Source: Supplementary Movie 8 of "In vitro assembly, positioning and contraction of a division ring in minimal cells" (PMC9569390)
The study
The authors put Escherichia coli division proteins inside giant lipid vesicles, as purified proteins or made inside by a cell-free expression system, and film how they organise. There are no living cells.

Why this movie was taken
It is a zoom on one vesicle from a wider field, in which five proteins are made together from DNA templates at 37 °C: FtsA, FtsZ, MinC, MinD and MinE. FtsZ is a filament-forming division protein, FtsA its membrane anchor; the Min proteins regulate where FtsZ assembles. The vesicle also contains the crowding agent Ficoll70. Left: 3D maximum projection, FtsZ-G55-Venus-Q56 in green, mCherry-MinC in magenta (overlap looks white). Right: a transmitted-light view, apparently differential interference contrast (DIC) at the vesicle's equatorial plane. The printed clock (hh:mm:ss) runs from 00:00:00 to 02:13:00, about 20 s per frame over 400 frames; expression had already begun before time zero (the exact delay is unsure). Scale bar probably 10 µm (taken from a related figure).

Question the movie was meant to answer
How are FtsZ and MinC distributed in the vesicle over time as the proteins are made, and does the vesicle's outline change or stay the same?

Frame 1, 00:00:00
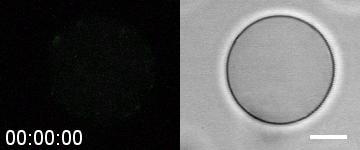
This giant lipid vesicle is a cell-sized container in which transcription and translation from DNA produce five E. coli division proteins. In E. coli, FtsZ polymerises with GTP into treadmilling filaments, and FtsA tethers them to the membrane through its amphipathic helix. MinD binds the membrane as an ATP dimer and recruits MinC, which destabilises FtsZ filaments; MinE triggers MinD's ATP hydrolysis, releasing MinD and MinC. This cycle makes the Min proteins oscillate between the poles, so FtsZ assembles where time-averaged MinC is lowest, at mid-cell. The experiment asks whether newly made proteins can organise themselves this way inside a closed membrane, and whether they deform it. Ficoll70 stands in for cytoplasmic crowding, which generally favours FtsZ bundling.

The system is still near its starting point. FtsZ-Venus is barely above background, a weak haze over the vesicle with one slightly brighter patch at its edge, perhaps an early FtsZ cluster or a lipid spot. No filament network is resolved, and mCherry-MinC is undetectable. Protein levels are probably still low, although slow fluorophore maturation, especially of mCherry, could hide some protein already made. The membrane outline is smooth and circular, about 29 µm across if the bar is 10 µm, with no sign of constriction.

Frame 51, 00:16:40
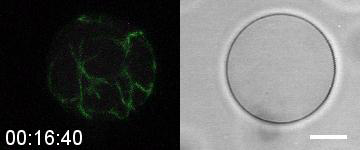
FtsZ has passed from a faint haze to a connected network of membrane-associated bundles, probably because synthesis has carried it past the concentration needed for polymerisation while FtsA became available to anchor it. Scattered patches appear within about 3 minutes, short strands by 6 to 8, and from 11 minutes these lengthen, brighten and join at branch points. Some strands hold their place for 10 minutes, so the growing network is fairly persistent, although subunits may still be treadmilling within it. Ficoll70 probably helps the filaments bundle laterally. The projection cannot prove membrane attachment, but strands that follow the vesicle's edge support it.

MinC remains undetectable, and FtsZ shows no periodic clearing, so Min patterning is not yet evident; dark, immature mCherry could still hide some MinC. The outline stays circular and nearly unchanged in size, so this sparse network is not visibly deforming the membrane at its equator.

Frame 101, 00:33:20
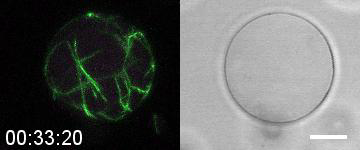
FtsZ is now mostly reinforcing the network it already built: bundles brighten, lengthen and straighten while most junctions keep their places. Near one junction, a short curved strand is replaced by a straight one by about 22 minutes. This strand extends a little further, then thickens and brightens, most clearly in the last 3 minutes, when neighbouring strands seem to draw together. Continued synthesis probably supplies FtsZ that adds to existing bundles, while Ficoll70 crowding favours lateral association. Stiffer bundles would bend less, which could explain the straightening, although sliding or rearrangement along the membrane would look similar.

MinC is at most a very faint haze in the lumen, at the limit of detection, and shows no membrane patch or wave. FtsZ bundles persist without periodic clearing, so any active MinCD is not yet visibly dismantling them. The equator remains circular and essentially the same size, so the thicker bundles still cause no detectable constriction there.

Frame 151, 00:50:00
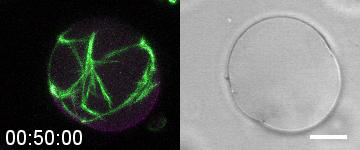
MinC and FtsZ reorganise together, and almost at once. The FtsZ network keeps its form until 43:20. Within one 20 s step MinC then forms a clear cap over the upper membrane, where several FtsZ strands fade while others splay, and by 44:00 MinC lines the opposite, lower side. From then on it changes sides in nearly every view, so the Min system is oscillating from its first appearance, with a period near 43 s (close to the sampling limit). The abrupt start suggests that MinD and MinE have passed a threshold for pattern formation, rather than MinC simply accumulating at one place.

By 47 minutes many FtsZ strands have merged into thicker bundles around FtsZ-poor regions. Probably filaments are dismantled or displaced where MinC visits while surviving bundles coalesce elsewhere. MinC is the likely inhibitor, though MinDE alone can also pattern FtsA-anchored FtsZ (PMC9262947).

The membrane changes too. From 44:20 its lower-right side repeatedly bulges and retracts, with slight kinks near the FtsZ bundles, and the outline goes between nearly circular and about 9% longer than wide. Bundles may be constraining the membrane locally, but attached lipid material disappears from the outside at the same time, so added membrane or a changed focal plane could contribute. There is no clear division-like constriction.

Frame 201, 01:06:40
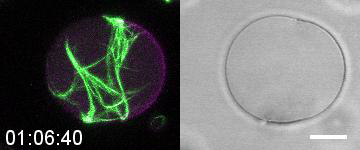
MinC keeps changing sides of the vesicle. Its cap is on the lower-right membrane at 52:20, on the opposite side at 52:40 and back at 53:00, while the FtsZ network barely moves, so rolling cannot explain these switches. Probably MinD recruits MinC at one side until MinE releases both to rebind at the other. The cycle takes about 45 s at first and about 65 s by the end of this interval, perhaps because continuing synthesis changes the balance between MinD and MinE.

Between about 56 and 61 minutes the FtsZ network turns largely as a unit, then settles as a thick band crossing the vesicle. The axis of MinC exchange turns with it, so the two caps stay on either side of the band. The whole vesicle may have rotated, or each protein pattern may be holding the other in place. FtsZ's thick bundles survive these cycles, so MinC appears to confine them rather than dissolve them.

The membrane swings between nearly circular and up to about 17% longer than wide, for example elongated at 01:01:00 and rounder at 01:01:40, with slight kinks where the band meets the edge. Such fast, reversible changes fit a response to the Min cycle around an FtsZ band that squeezes or braces the membrane, although turning could also alter the visible axis. There is no deep constriction.

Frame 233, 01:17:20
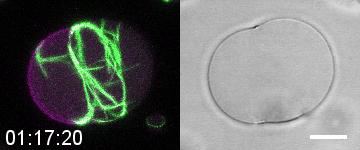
MinC now changes sides about once every 30 s, a cycle of about 61–64 s, and the FtsZ scaffold between its caps switches shape in step before it consolidates. A thick FtsZ arc bridges the two upper bundles while MinC is on the right, at 01:08:00 and 01:10:00, and is absent while MinC is on the left, at 01:08:20 and 01:09:40. From about 01:13:00 the arc stays through both phases, completing a looped band. Probably FtsZ repeatedly assembled or swung into place there until enough had bundled to withstand the Min cycle.

Thinner strands remain more vulnerable. They spread over the left lobe at 01:11:00 and 01:12:00, with MinC on the right, and are lost at 01:10:40 and 01:11:40, when MinC occupies the left. This repeated loss and return suggests that MinC dismantles sparse filaments which then regrow, although the lobe's changing size may also hide or bunch them. By the end they have largely gone, leaving a branched remnant.

The membrane follows the same rhythm. The left edge shifts by about 4 µm between views, and the vesicle goes from about 23% longer than wide at 01:13:20 to 8% at 01:13:40, reaching about 20% again at 01:17:20. A notch already marks where the band meets the edge at 01:13:20. The indentation remains shallow.

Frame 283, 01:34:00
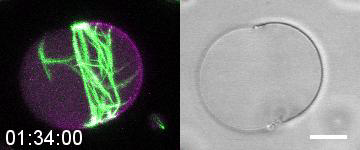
The Min cycle continues, at about 61–66 s, around an FtsZ band that is tightening. MinC is on the right at 01:20:00, weak on both sides during a handover at 01:25:40, left at 01:28:20 and right again at 01:34:00. FtsZ's thick bundles stay between these caps, and their loose loop becomes a narrower set of straighter, nearly parallel cables spanning the waist, probably through Ficoll70-aided bundling and Min exclusion from both sides. The left branched FtsZ remnant survives repeated MinC visits, so exposure alone does not remove every thinner structure.

The membrane lobes swell and shrink every cycle past the nearly stationary band, trailing MinC by about a quarter of a cycle. MinC lines the left at 01:25:20, the left lobe is larger 20 s later, and by 01:26:00 MinC is on the right as the left lobe shrinks. The edges swing by about 6–8 µm. Because of this delay, a lobe can be large just as MinC is leaving it. Min binding probably alters membrane mechanics, since MinDE oscillations reversibly deform giant vesicles in other work (PMC7986748).

Folds and bright membrane material sharpen at the band's ends, consistent with local pinching, yet the waist remains wide.

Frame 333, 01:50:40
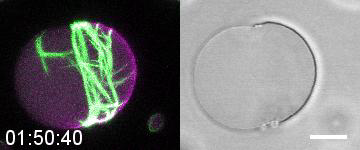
MinC, FtsZ and vesicle shape now keep a regular phase relation, and the cycle has slowed to about 72–75 s. MinC collects on whichever lobe is small, that lobe swells, and MinC then moves to the other lobe, so swelling trails MinC by about a quarter of a cycle. On the right, MinC lines a small lobe at 01:39:40 and a larger one at 01:40:00; on the left it has arrived on a small lobe by 01:45:00, strengthens as that lobe enlarges at 01:45:20, and has moved right by 01:45:40. Min binding probably changes membrane curvature or tension; MinD binding is reported to change spontaneous curvature (PMC7986748).

FtsZ's thick band stays put while both outer edges swing about 8 µm past it, so lumen must pass through a still-open waist, or the band must slide along the membrane as the vesicle body moves back and forth. The left FtsZ remnant follows its lobe, but only over about 3 µm; its stem splays into a fork when the lobe shrinks and narrows as it swells, as expected of filaments tied to both membrane and band. Membrane beads persist at the band's lower end, but constriction has not clearly deepened.

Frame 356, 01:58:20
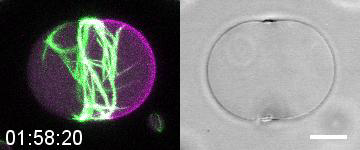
MinC keeps alternating between the lobes at about 75 s per cycle. It lines the right at 01:54:40, the left at 01:55:00 and 01:55:20, the right at 01:55:40 and 01:56:00, and the left again at 01:56:20 and 01:57:40, before the right cap at 01:58:20. Each lobe still swells behind its MinC: the left is largest at 01:55:20 as its cap is about to leave, and 40 s later the right has swollen while the left has shrunk.

FtsZ's thinner strands follow the same rhythm. As the right lobe swells its fine strands fade, while a fine web spreads between the left remnant and the band, clearly at 01:56:00 and 01:57:20; when the left lobe swells the web disappears and the right strands return. MinC probably trims FtsZ on its side while filaments regrow opposite, though stretching and slackening contribute because strand visibility also tracks lobe size. The left remnant now changes behaviour: it is drawn close against the band when the left lobe is largest, instead of moving outward with the edge.

The thick band persists. The vesicle passes from about 4–8% longer than wide when one lobe dominates to about 20–24% when the lobes are nearly equal, with flattened flanks. The waist has narrowed only slightly, by roughly a tenth of the original diameter.

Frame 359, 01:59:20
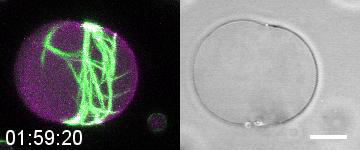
The Min system runs through about three-quarters of an oscillation here. MinC lines the right lobe at 01:58:20, has largely left it by 01:58:40 as a faint rim appears on the left, coats the left lobe at 01:59:00, then is mostly diffuse by 01:59:20 as a weak rim returns on the right. The strong caps are 40 s apart, so the period is roughly 80 s. Views 20 s apart could not by themselves exclude a faster cycle near 27 s, which would also reverse the apparent order of events, but a slow cycle is likelier: at least one vesicle with purified Min proteins in this study, filmed every 10 s, cycles in about 73 s.

The lobes follow this rhythm: each starts small as MinC arrives, is mid-swelling under full coverage, and is largest as MinC leaves. Both outer edges shift about 7 µm within 40 s. Min binding probably alters membrane tension or curvature.

FtsZ's band persists. Its left bundle splays when that lobe is smallest and realigns within 20 s, suggesting flexing or changed viewing geometry more than regrowth. The vesicle is most elongated when the lobes are equal, and the waist remains open.

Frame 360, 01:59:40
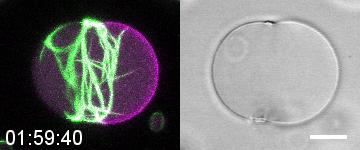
The Min system completes its cycle: MinC again lines the right lobe at 01:59:40, as at 01:58:20, supporting the roughly 80 s period. The rim that was faint 20 s ago becomes a strong cap while MinC in the left lobe fades, consistent with MinD rebinding on the right and drawing MinC from the lumen.

The lobes follow as before. Both outer edges shift about 5 µm rightward past the nearly stationary band, so the right lobe swells mid-coverage and the two become almost equal. The vesicle elongates to about 23%, with small notches at the band's ends but an open waist.

FtsZ's thinner structures respond by side. On the MinC-rich right, one fine strand disappears and another weakens; on the left, strands broaden into a diffuse sheet beside the band. MinC-driven trimming and regrowth could explain this, but the shrinking left lobe could also slacken and bunch its filaments. The thick cables persist despite more overlapping MinC signal, although projection cannot prove MinC is bound to them.

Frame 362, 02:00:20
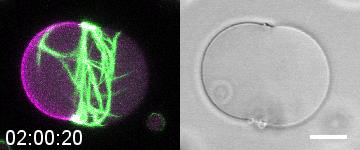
The Min system now hands over from right to left, repeating the strong left cap seen 80 s earlier, so both sides support the same period. MinC has left most of the right membrane by 02:00:00, when its signal is diffuse over that lobe and a rim is rising on the left. By 02:00:20 it coats the left lobe, probably because MinD has rebound there.

The left lobe is smallest as MinC arrives, its edge having drawn in about 2 µm, then bulges out about 5 µm within 20 s as the right lobe shrinks. The vesicle goes from about 23% elongated to 7% and back, a reversible shape cycle with no lasting constriction.

FtsZ's left sheet resolves into a bowed bundle at minimum lobe size, then realigns beside the band as the lobe swells. This favours slackening and tightening over regrowth, though MinC may trim its diffuse lower part. A second fine strand faintly returns on the MinC-poor right, consistent with local regrowth, but the right lobe has also shrunk. The thick band persists.

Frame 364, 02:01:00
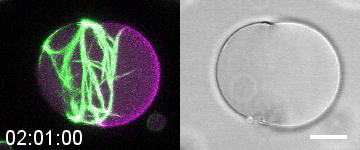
The Min system swings back from left to right, matching the right cap seen 80 s earlier. By 02:00:40 MinC has left the left rim and its signal there is diffuse, while a moderate rim rises on the right; by 02:01:00 this is a strong cap. MinE has probably released the left MinD and MinC, which rebind opposite.

The lobes keep their lag. The left is largest just as MinC leaves; then within 20 s its edge retracts about 5 µm and the right edge advances about 4 µm, at nearly constant equatorial area, as expected if lumen shifts through the open waist.

FtsZ's left bundle, straight against the band at 02:00:40, bows outward as its lobe shrinks, with a diffuse lower part. Slackening fits the bowing; filament regrowth on MinC-poor membrane may add the haze. On the right, the second fine strand, clearer at 02:00:40, fades under MinC. This repeat strengthens the case for cyclic trimming, while the thick band persists without deeper constriction.

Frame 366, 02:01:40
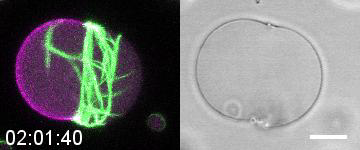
The Min system hands over to the left again, and the order of events is clearer. By 02:01:20 MinC has left most of the right membrane, with a patch lingering beside the band's lower end, and already lines the left. Yet both lobe edges have barely moved. Only by 02:01:40 does the left edge advance and the right retract, by about 5–6 µm each. MinC arrival therefore precedes the swelling, as expected if Min binding alters membrane mechanics, although this order alone does not prove cause. The left cap matches the one 80 s earlier.

FtsZ's diffuse lower sheet has thinned by 02:01:20, before the left lobe swells. This favours MinC trimming of the haze over simple stretching. The bowed bundle, in contrast, mostly realigns with the band during swelling, consistent with tightening. The branched remnant survives but is not carried outward: it stays near the band while the membrane edge moves past it, so it goes from the lobe's rim to its face. The second fine strand on the right is still missing at 02:01:20, although MinC has left, and reappears only as that lobe shrinks, so lobe geometry as well as MinC governs its visibility. The thick band persists, its waist open.

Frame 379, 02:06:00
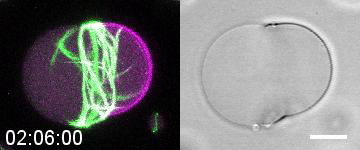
The Min oscillator keeps running at about 75 s per cycle. Left MinC caps recur at 02:01:40, 02:03:00, 02:04:00 and 02:05:20, alternating with right caps. Because views and cycle are out of step, the left lobe is caught at different stages, large at 02:03:00 and smaller at 02:04:00, while its swelling still lags MinC.

FtsZ's left side cycles too, but weakens. The diffuse sheet and slanting bundle are present at 02:02:20 and 02:03:40, vanish at 02:03:00 and 02:04:20 as the lobe swells, return only as a thin strand at 02:05:00, and are nearly absent at 02:06:00, although lobe size and MinC position are then close to those at 02:02:20. Slackening alone therefore cannot explain them; probably fewer filaments reassemble or more merge into the band. The remnant lies closest to the band when the left lobe is largest, and is about 3 µm nearer at 02:06:00 than at a similar lobe size earlier.

During right phases MinC signal follows many thick cables, probably by binding FtsZ, yet they survive. The lower right strand also persists under MinC while its lobe is small, weakening simple trimming. The vesicle goes from about 5% elongated at 02:05:40 to about 25% at 02:06:00, with a sharper lower notch but an open waist.

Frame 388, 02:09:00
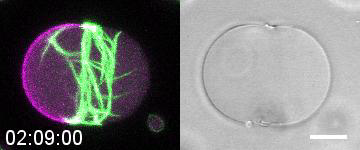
The Min system alternates at nearly the same pace, about 72–75 s per cycle: MinC caps the left at 02:06:40, fades there at 02:08:00, returns at 02:08:40 and is strong again at 02:09:00. Lobe swelling still lags its arrival; from 02:08:40 the left edge advances about 4 µm in 20 s.

FtsZ's slanting bundle and diffuse sheet rebuild beside the band, strongest at 02:08:40 as MinC begins to reach the smallest left lobe. They are weak at 02:07:20, when that lobe is also small but MinC is on the right. The bundle is visible at 02:09:00 but not at 02:06:00, at almost equal lobe size. Slackening alone cannot explain that; probably filaments regrow on MinC-poor membrane, then are trimmed, although the lobe also retracts a little further by 02:08:40. The remnant survives MinC overlap and again lies nearest the band when its lobe is large.

The vesicle stays about 17–30% elongated in these views, including both lobe extremes that are sampled, with notches where the band meets the edge. The band is probably holding the waist while the lobes exchange volume, but the waist remains open.

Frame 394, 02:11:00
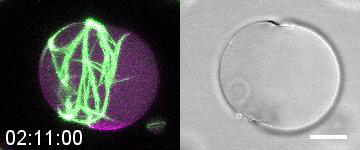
The Min system completes more than one further cycle at nearly its previous pace. MinC leaves the left at 02:09:20, caps the right at 02:09:40, and returns left by 02:10:00. Another right cap at 02:10:40 is fading by 02:11:00, leaving a patch beside the band's lower end as a faint left rim forms. The lobes still lag: the left edge advances about 5 µm after 02:10:00, then retracts similarly by 02:11:00.

FtsZ's left bundle splays into a bowed cable as that lobe shrinks. It straightens against the band by 02:10:20, then reappears, almost whole, within 20 s of 02:10:40. That speed favours peeling or slackening of an existing cable, with regrowth probably adding haze. The right side's second fine strand disappears only after MinC arrives, consistent with delayed trimming, although lobe swelling coincides.

The vesicle rounds from about 27% to 10% elongated, so the elongation is part of the reversible lobe cycle rather than a fixed shape. The band notches the membrane but the waist remains open.

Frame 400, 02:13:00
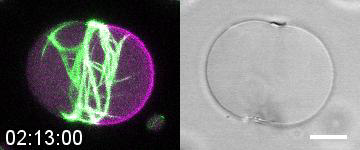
The Min oscillator is still running as the movie ends. MinC caps the left lobe at 02:11:20 and 02:12:20, and the right at 02:12:00 and 02:13:00. Views 60 s apart catch a slightly earlier stage each time, consistent with a cycle of about 72–75 s. Between caps, diffuse MinC stays brighter over the left lobe; it may be luminal, but the projection could also include MinC on the membrane facing or behind the camera.

The lobes still lag MinC: the left edge advances about 4 µm between 02:12:20 and 02:12:40, then retracts about 3 µm as MinC caps the right.

FtsZ's left bundle repeatedly realigns and peels away, with haze returning on the MinC-poor side, supporting flexing plus probable regrowth. The second fine strand on the right is clear at 02:11:20 and 02:12:40 but not at 02:12:20, when MinC is already on the left and the right lobe is still large. It fades under the right caps at 02:12:00 and 02:13:00. Its visibility therefore depends on lobe size as well as MinC.

The thick band and remnant persist. The vesicle is again about 21% elongated, notched at the band's ends but with an open waist: cyclic deformation, without visible division.

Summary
DNA-programmed synthesis lets five division proteins organise themselves inside a lipid vesicle. FtsA probably anchors FtsZ to the membrane; MinD recruits MinC, and MinE releases both, so MinC cycles between sides. At time zero FtsZ was barely detectable and the membrane circular. By about 17 minutes FtsZ had formed a connected bundle network, which thickened by 33. MinC appeared abruptly on the membrane at 43:40, switched sides by 44:00 and oscillated from then on, while FtsZ strands faded, splayed and coalesced. The Min period lengthened from about 43 s at onset to 61–66 s between 57 minutes and 01:40, then 72–78 s. By 01:06:40 FtsZ formed a thick band across the vesicle between two MinC-visited sides. After switching shape with the Min cycle until about 01:13, it tightened into near-parallel cables by 01:34 and persisted to 02:13:00. The membrane flexed slightly from the first Min cycles; from about 01:13 two lobes swelled and shrank strongly at the same rhythm, about a quarter-cycle after MinC's arrival. Late in the movie the vesicle varied between about 5% and 29% elongated. The waist narrowed by roughly a tenth but never closed.

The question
The movie answers clearly how the visible proteins are distributed and that the outline changes. FtsZ passes from haze (00:00:00) to a network (00:16:40), then a lasting central band (01:06:40 onward). MinC appears later (00:43:40) and alternates between opposite sides, left at 02:01:40 and right at 02:13:00. The outline is circular at first, flexes slightly from about 44 minutes, is notched and clearly elongated by about 01:13, then is cyclically deformed, without division. The cause is answered only partly. In the study's related movies, a similar-sized vesicle with FtsA and FtsZ but no Min keeps a mesh, stays nearly circular and does not move back and forth; two large vesicles with Min but no FtsZ carry MinC patterns, stay rounder than this one and shift much less. Strong cyclic elongation therefore seems to need both systems, but those are different vesicles with different expression mixes. Immature mCherry could hide early MinC, and the projection cannot prove membrane attachment or a closed FtsZ ring.

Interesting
First, lobe swelling lags MinC's arrival (01:59:20, 02:01:40). Min binding may alter membrane tension or curvature, as MinDE oscillations do in other giant vesicles (PMC7986748), driving lumen through the waist; alternatively, the band slides along the membrane. The lag is consistent over many cycles if the period is near 75 s; with a view every 20 s, a faster cycle near 27 s would reverse the order, though it is less likely. Follow a membrane dye in faster 3D imaging, and omit MinE or FtsZ.

Second, thick FtsZ cables survive MinC signal along them, while fine right-side strands and the left-side sheet come and go each cycle. Bundling may protect filaments. I am confident the cables persist, less so about trimming, because strand visibility follows lobe size at least as closely as MinC, and fine strands sometimes persist under a MinC cap (02:06:00). MinDE can also pattern FtsA-anchored FtsZ without MinC (PMC9262947). Vary Ficoll70, use a MinC mutant that cannot inhibit FtsZ, and measure turnover by photobleaching.

Third, membrane beads and folds collect where the band meets the edge (01:59:20, 02:13:00). FtsZ may gather excess membrane or pinch small buds there. Their position is clear, but their origin is uncertain; attached lipid debris is possible. Label the lipid, deflate vesicles osmotically to vary spare membrane, and test whether lumenal dye in the beads recovers after photobleaching.

